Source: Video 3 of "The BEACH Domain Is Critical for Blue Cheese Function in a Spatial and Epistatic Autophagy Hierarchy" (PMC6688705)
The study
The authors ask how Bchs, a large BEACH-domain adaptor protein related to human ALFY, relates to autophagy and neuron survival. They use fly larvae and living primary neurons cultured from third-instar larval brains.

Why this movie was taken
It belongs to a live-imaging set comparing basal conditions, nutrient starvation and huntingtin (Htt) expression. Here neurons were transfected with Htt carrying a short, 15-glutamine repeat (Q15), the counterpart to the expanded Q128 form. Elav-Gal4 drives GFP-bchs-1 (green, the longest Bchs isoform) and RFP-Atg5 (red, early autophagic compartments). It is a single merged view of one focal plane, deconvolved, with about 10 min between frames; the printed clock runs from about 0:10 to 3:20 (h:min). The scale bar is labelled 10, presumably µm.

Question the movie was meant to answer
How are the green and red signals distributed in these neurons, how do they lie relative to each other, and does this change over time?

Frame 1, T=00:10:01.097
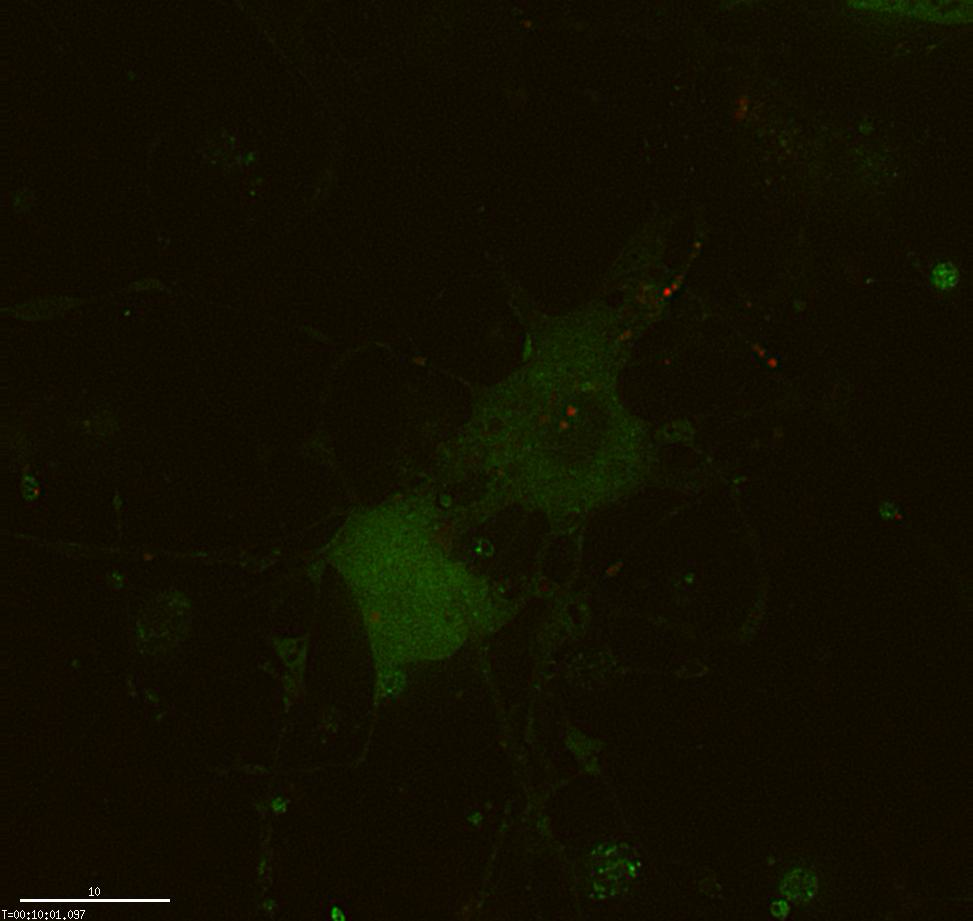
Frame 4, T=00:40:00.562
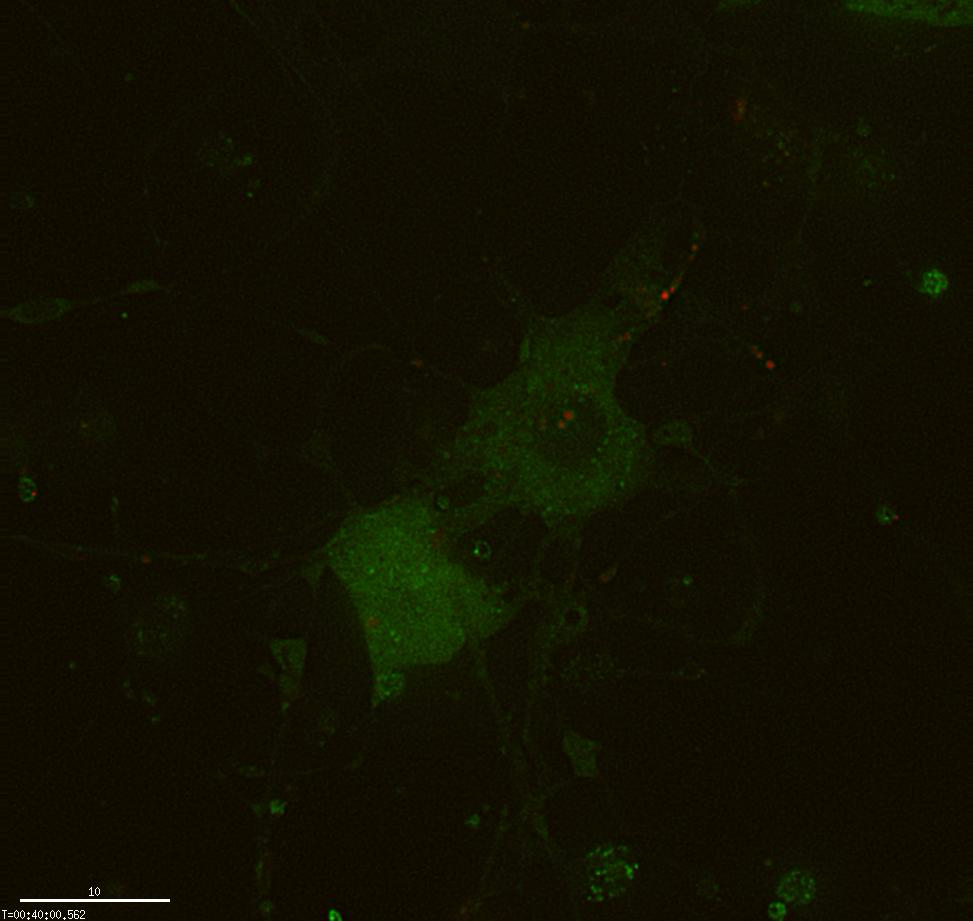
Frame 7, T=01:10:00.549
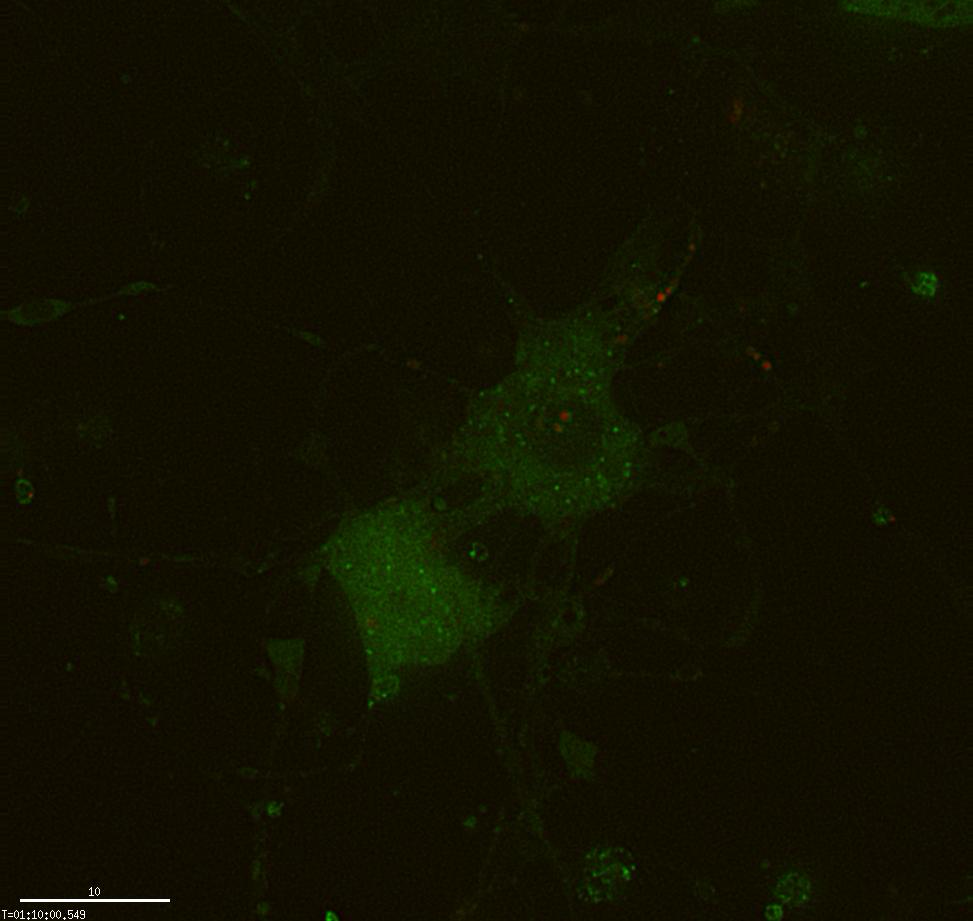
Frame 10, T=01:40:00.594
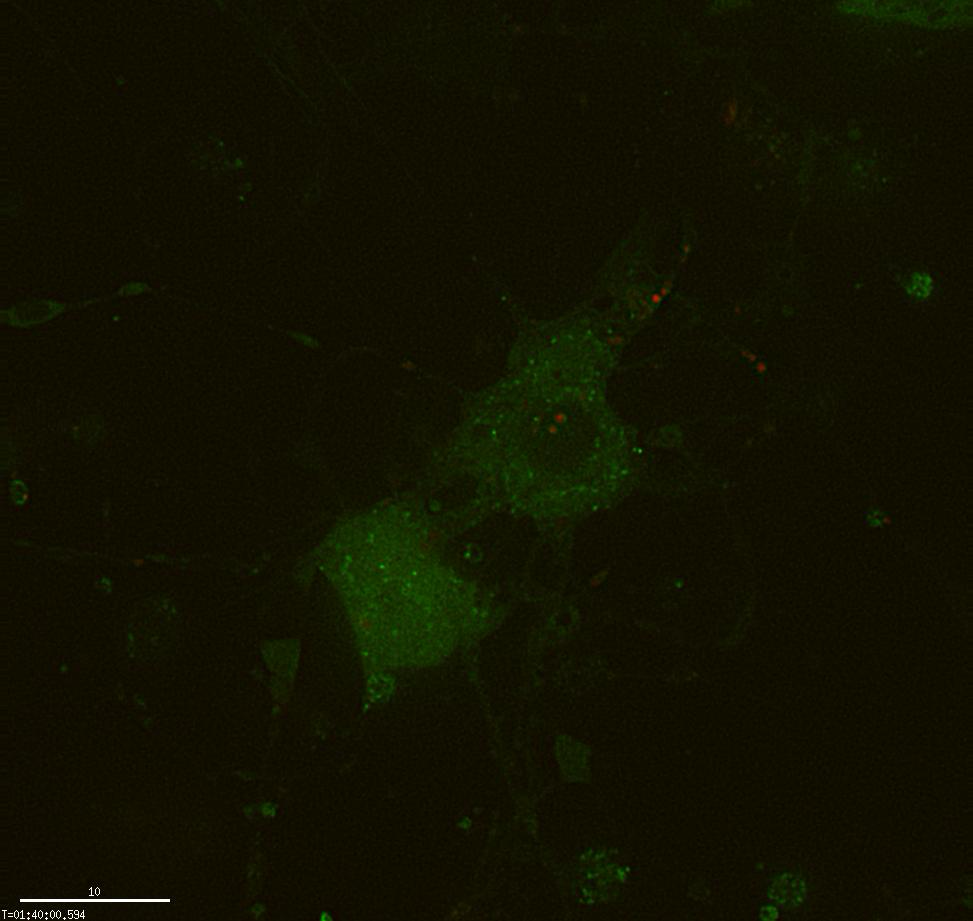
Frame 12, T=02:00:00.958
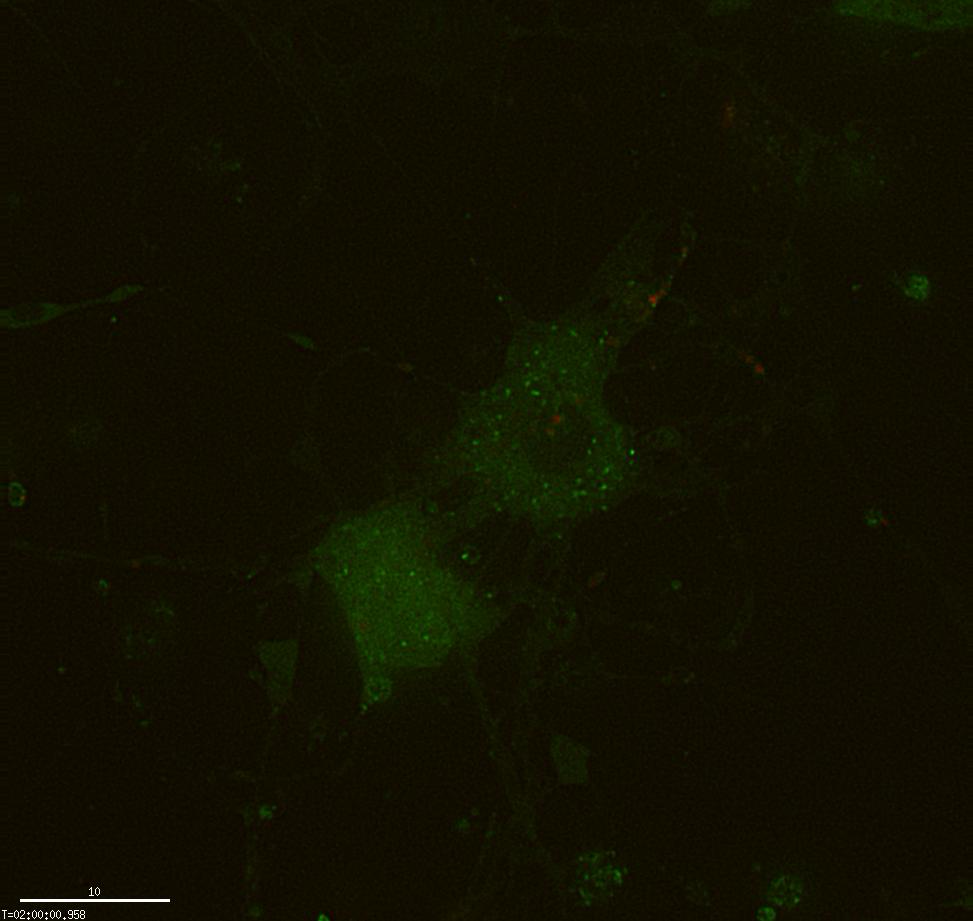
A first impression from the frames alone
Both neurons gather Bchs into small dots during the first hour without gathering it on the Atg5 sites. Seen: both somata hold almost even Bchs at 10 min, grains appear over successive time points, and distinct dots are clear by 70 min. The fixed Atg5 puncta stay comparably compact. Known: human ALFY binds PI3P and can gather on endosomal membranes. Inference: two separate cells changing together suggests a shared trigger, such as illumination, transfer to the microscope, temperature or medium change. If so, punctate Bchs in a live-imaging set could partly report time on the stage rather than the Htt or starvation condition.

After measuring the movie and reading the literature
Protein dots appear during filming in two neurons
In both neurons of one movie, the clean-up protein Blue cheese starts nearly evenly spread and partly gathers into small dots within about an hour, not on the one lasting spot of an autophagy marker that could be followed; most neurons measured in five other movies do not show this lasting change, and the cause was not tested.

The decisive controls do not exist here: no z-stack, no unexposed sister cells, no GFP-only cells and no endosome marker. Cause and identity of the dots are therefore untested.

What is seen is clear but narrow. In 2 of 2 neurons of this one movie, GFP-Bchs, nearly even apart from a few specks at 10 min, forms dots. Pooled counts rise from 5 to 30 by 70 min and then level off. The brightest peaks grow 1.8-fold and 2.3-fold, while the dark-minimum control and mean green barely move. The bright/dark ratio climbs in each cell over frames 1-7. Edge sharpness, nuclear contrast, soma area and red punctum width stay steady over those frames. Dots hold only 2-4% of soma green.

Several measurements weaken this. Raw peak height has no significant whole-movie trend in the lower cell, and dark minima also multiply in the upper cell. Frame-to-frame changes share sign in 14 of 19 steps, with a weak correlation, which might be shared focus jitter. Later frames lose sharpness. Blur alone can remove dots. I give a focus change about one chance in four.

The one Atg5 punctum followed throughout gains no green, and few dots are centred on red. With three to eight red puncta per frame, adjacency, which the authors report as occasional, is not excluded.

Does filming cause it? Not as a rule. Among nine other soma regions in five movies, one rises and stays up without a significant trend (Movie 5, untransfected), one rises and falls back, and seven show no sustained gain, including the Q15 neuron of Movie 7. Planted dots are recovered about half the time, so faint ones could be missed. The two neurons here adjoin in one dish and are one event, not two proofs of an outside trigger.

My inference, about even odds, is that a small Bchs pool is recruited to vesicles. Human GFP-ALFY sits on mobile early endosomes and is temperature-sensitive. In fixed neurons endogenous Bchs is granular even in controls and overlaps Rab11, so dots are an ordinary state; the nearly even start is the odd part.

The paper prints these frames in Figure S9C, where the dots visibly sharpen, but describes mainly homogeneous Bchs with occasional puncta. What remains new is the time count in one dish: a modest caution about single time points.

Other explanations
1. Axial drift or focus change revealing dots already present: about 25%. For: single plane, about 20 px lateral drift, shared sign of change in 14 of 19 steps, blur removes dots. Against: edge, nucleus, area and red punctum width steady through frame 7. Would be settled by a z-stack.
2. Stress- or light-induced clusters without membrane: about 15%. For: overexpression and two 800 ms exposures each time. Against: no gain in most other regions under the stated protocol.
3. Autofluorescent granules: about 5%. No GFP-only control; colour was uninformative.
4. Deconvolution or compression grain: about 3% as the whole cause. Against: dark control. For a part: more dark minima late in the upper cell.
5. Htt Q15 effect: about 2%. The Q15 neuron in Movie 7 shows no gain; DNA was present for 48 h beforehand.
6. Recruitment to Atg5 sites: not seen at the followed punctum; adjacency not excluded.

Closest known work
Nearest opened: PMC8919339 (passages only). Same: full-length GFP-tagged orthologue in small dynamic dots, mainly early endosomes, location labile with temperature. Different: human HeLa cells; no gradual build-up from an even state in the passages read.
PMC6688705 (source, opened): same movie, dots visible in S9C, granular endogenous Bchs in Figures 5 and 7; the time change is printed but not stated or counted.
Left as new: only the count of dots over time in one dish, and that most other filmed cells do not follow.
PMC11567556, PMC8718804 (phototoxicity) and PMC4671070 (bchs, ceramide): search abstracts only, not opened; general background.

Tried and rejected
Low-threshold count: dominated by edges and noise, replaced by mask-normalised peaks with a dark control. Colour as an autofluorescence test: uninformative. Random-placement test of green-red proximity: 3-8 red puncta per frame, inconclusive, at times near or above the chance limit. Planted dots: 11 of 20 net recovered in main frame 1 and 8 of 20 in Movie 2 frame 25, so faint dots can be missed. Synchrony of the two cells: 14 of 19 same sign, r 0.27, inconclusive. Bleaching and display gain rejected. Focus change is reduced, not excluded.

